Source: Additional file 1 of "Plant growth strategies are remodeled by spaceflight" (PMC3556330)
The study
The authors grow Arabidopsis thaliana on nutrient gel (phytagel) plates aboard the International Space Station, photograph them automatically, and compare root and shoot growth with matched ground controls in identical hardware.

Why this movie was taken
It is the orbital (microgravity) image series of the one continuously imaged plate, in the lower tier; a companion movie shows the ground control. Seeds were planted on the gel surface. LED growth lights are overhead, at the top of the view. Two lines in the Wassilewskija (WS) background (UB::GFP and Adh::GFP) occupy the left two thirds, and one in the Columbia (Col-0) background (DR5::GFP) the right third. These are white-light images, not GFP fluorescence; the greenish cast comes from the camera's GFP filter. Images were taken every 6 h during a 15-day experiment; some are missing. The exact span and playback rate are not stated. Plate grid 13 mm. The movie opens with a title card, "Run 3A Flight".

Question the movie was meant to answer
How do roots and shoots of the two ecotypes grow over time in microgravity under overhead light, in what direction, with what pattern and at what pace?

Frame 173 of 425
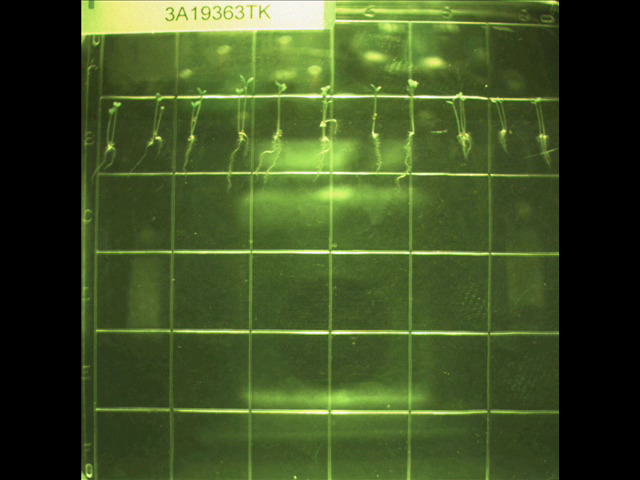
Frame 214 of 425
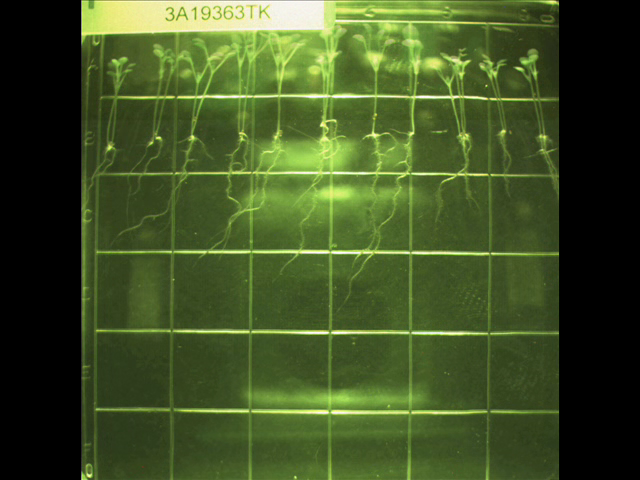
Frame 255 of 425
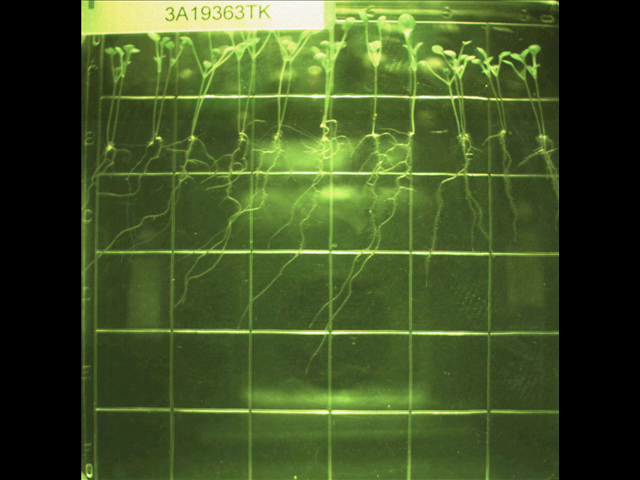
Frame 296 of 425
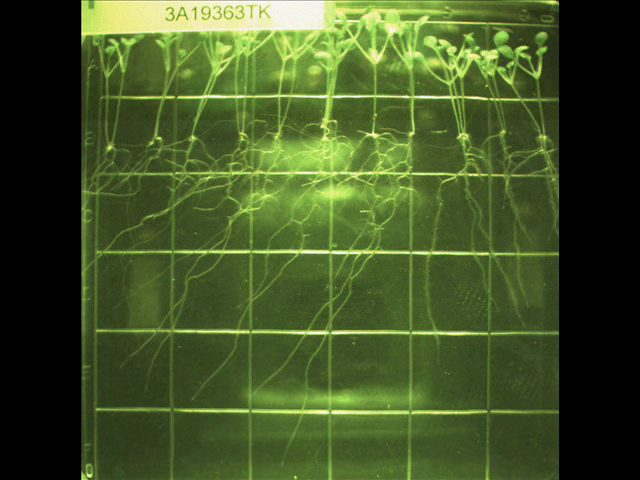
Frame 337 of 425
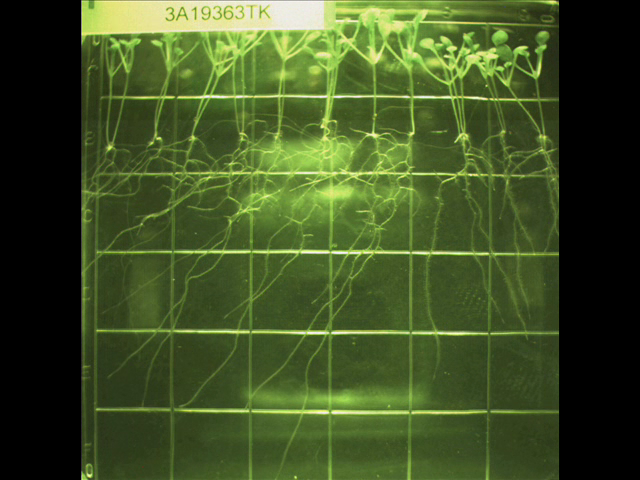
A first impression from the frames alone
Shoots used as light meters suggest that Col-0 root drift is mostly light-following, while WS roots carry an extra sideways bias. Seen: shoots on both flanks lean toward the plate centre and central shoots stand nearly straight. On both flanks the roots drift outward, so the root heading is roughly opposite to the shoot heading, including in many Col-0 plants. In central WS plants and the last WS site the axis is not straight: upright shoots sit above roots slanting to the shared side. Established: shoots grow toward light and roots generally away from it. Inference: if each shoot reports its local light direction, subtracting the opposite of the shoot angle from the root angle would leave little bias in Col-0 and a clear residual in WS. That would partly remove the confounding of genotype with plate position. Earlier notes considered an outward gradient but did not use each shoot as its own control.

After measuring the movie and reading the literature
Leaning shoots partly explain space-root slant
On one space-grown plate, shoots near both edges lean inward; measured against their own shoots, roots at all 8 sites of one Arabidopsis strain slant the same way and 3 of 3 sites of the other average near zero, but the strains occupy different parts of the plate and the ground plate does not support the light-following explanation.

The decisive tests cannot be run: no movie has the strains swapped, the light moved or the light mapped. The available test of the premise, whether roots follow their shoots within a strain, is positive but weak in flight (gain 1.52+/-0.64) and negative on the ground (0.08+/-0.24).

Shoots usually grow towards light and roots away. If a shoot reports local light, a root's deviation from its shoot's line should expose an intrinsic bias. I measured this at 11 flight sites, eight WS and three Col-0.

The geometry is mostly as described. Left-flank shoots lean right by 6-13 degrees, right-flank shoots lean left by 6-12, and central shoots are near upright. At frame 225, 8 of 8 WS sites have roots deviating the same way from their shoots' line, averaging -18.6+/-2.6 degrees. Three of three Col-0 sites average near zero, -1.0+/-2.4, but one of five Col-0 roots bends by -23 like WS, and one of ten WS roots is nearly straight. The raw strain gap of 33 degrees becomes 18. Site removal, swapped tips and simulated tracing error leave a gap. The contrast is weak at day 5 (p 0.10) and too sparsely traceable late (p 0.18).

The ground plate repeats the averages (WS -10, 7 of 8 sites negative; Col-0 -1, 4 of 4 within 6 degrees), but not the border contrast: -7.2 beside -5.6.

Interpretation is therefore limited. All Col-0 sites are on the right; a position-only trend extrapolated from WS includes all three flight Col-0 sites. With shoot and position as covariates the strain term is 9+/-12 degrees. Changing the assumed gain from 0 to 2 moves the flight gap from 33 to 2. Flight shoot lean may itself step at the strain border. Collinear seedling axes and parallax remain possible. What is seen is upright central WS shoots above slanted roots; light as the cause of Col-0 drift is untested.

The source paper already states that roots oppose shoots, WS skews and Col-0 hardly does. All six figures were opened; Fig 2 shows the leaning shoots unmeasured, Fig 5 plots roots against image vertical, and flight traces omit sites 1, 2 and 11. Later work under uniform light still discerned skew. A limited search found no shoot-referenced analysis.

Verdict: a modest re-analysis and a warning about position confounding. The known WS skew is probably real; how much Col-0 drift is light-following is open.

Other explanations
1. Position instead of strain (about 20% for the whole residual gap). Extrapolating within-WS trends to the Col-0 sites, with +/-25-33 deg intervals, includes 3 of 3 Col-0 sites for both raw root angle and residual in flight, so it is not excluded. Against: on the ground 3 of 4 raw Col-0 roots fall outside the interval, but only 1 of 4 residuals, barely.
2. Shoots are not strain-neutral light meters (about 40% that this matters). Flight lean steps -10.6+/-3.5 deg at the strain border beyond a linear position trend; with basal windows it is -9.3 to -4.5, SE 4.4-5.2, so suggestive only. Ground has no such step (+3.8+/-3.4). With the WS trend as light map the gap is 28.7 in flight and 4.5 on the ground.
3. Germination or rigid seedling axis: root and shoot start collinear and remain so in Col-0 (about 20%). Not separable from opposite phototropism here.
4. Parallax (about 15%). Shoots pass behind the label and handedness matches the harvest photograph, so the camera probably views the plant side and parallax would tilt shoots outward (inference). If viewed through gel it could mimic inward lean. Not measured.
5. Lens distortion: unlikely as main cause, grid within +/-0.9 deg.
6. Leaf crowding: late only; the leans exist at f177.
7. Tracing or tip-assignment error: does not remove the flight gap.

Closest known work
Nearest: PMC3556330 (source, opened), same plants and same strain contrast, opposite root and shoot growth stated; uses image vertical. Left as new: only the per-site shoot-referenced residual and the note that strain and position are confounded.
PMC3533921 (commentary, opened): restates those results; no shoot reference.
PMC7064724 (passages opened): WS, Col-0 and skew mutants in space under uniform light; skew trends still discerned. It removes the gradient instead of referencing shoots.
PMC5286820 (passages opened): WS skews and Col-0 hardly on tilted Earth plates; no shoot-angle correction in the passages found.
PMC11303767 (passages opened): light and dark on the ISS, transcriptomes; no root-shoot angle in the passages found.
PMC8657594: title and opening only; root illumination as an artefact.
Limited searches found no skew analysis referenced to hypocotyl direction.

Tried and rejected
Camera distortion (grid control); single-site dependence; late leaf crowding (early frames); tracing error and swapped tips. Strain, shoot and position together: collinear and uninformative. Late tracing: too few sites. My earlier draft said Col-0 sites 10 and 11 lay at or beyond the raw position interval in flight; the numbers in a check put all three inside, so that argument is withdrawn. My claim that the ground gap is also halved by light is withdrawn because the ground gain is 0.08. Tracing was manual, unblinded and by one reader; shoot step standard errors assume a linear trend.

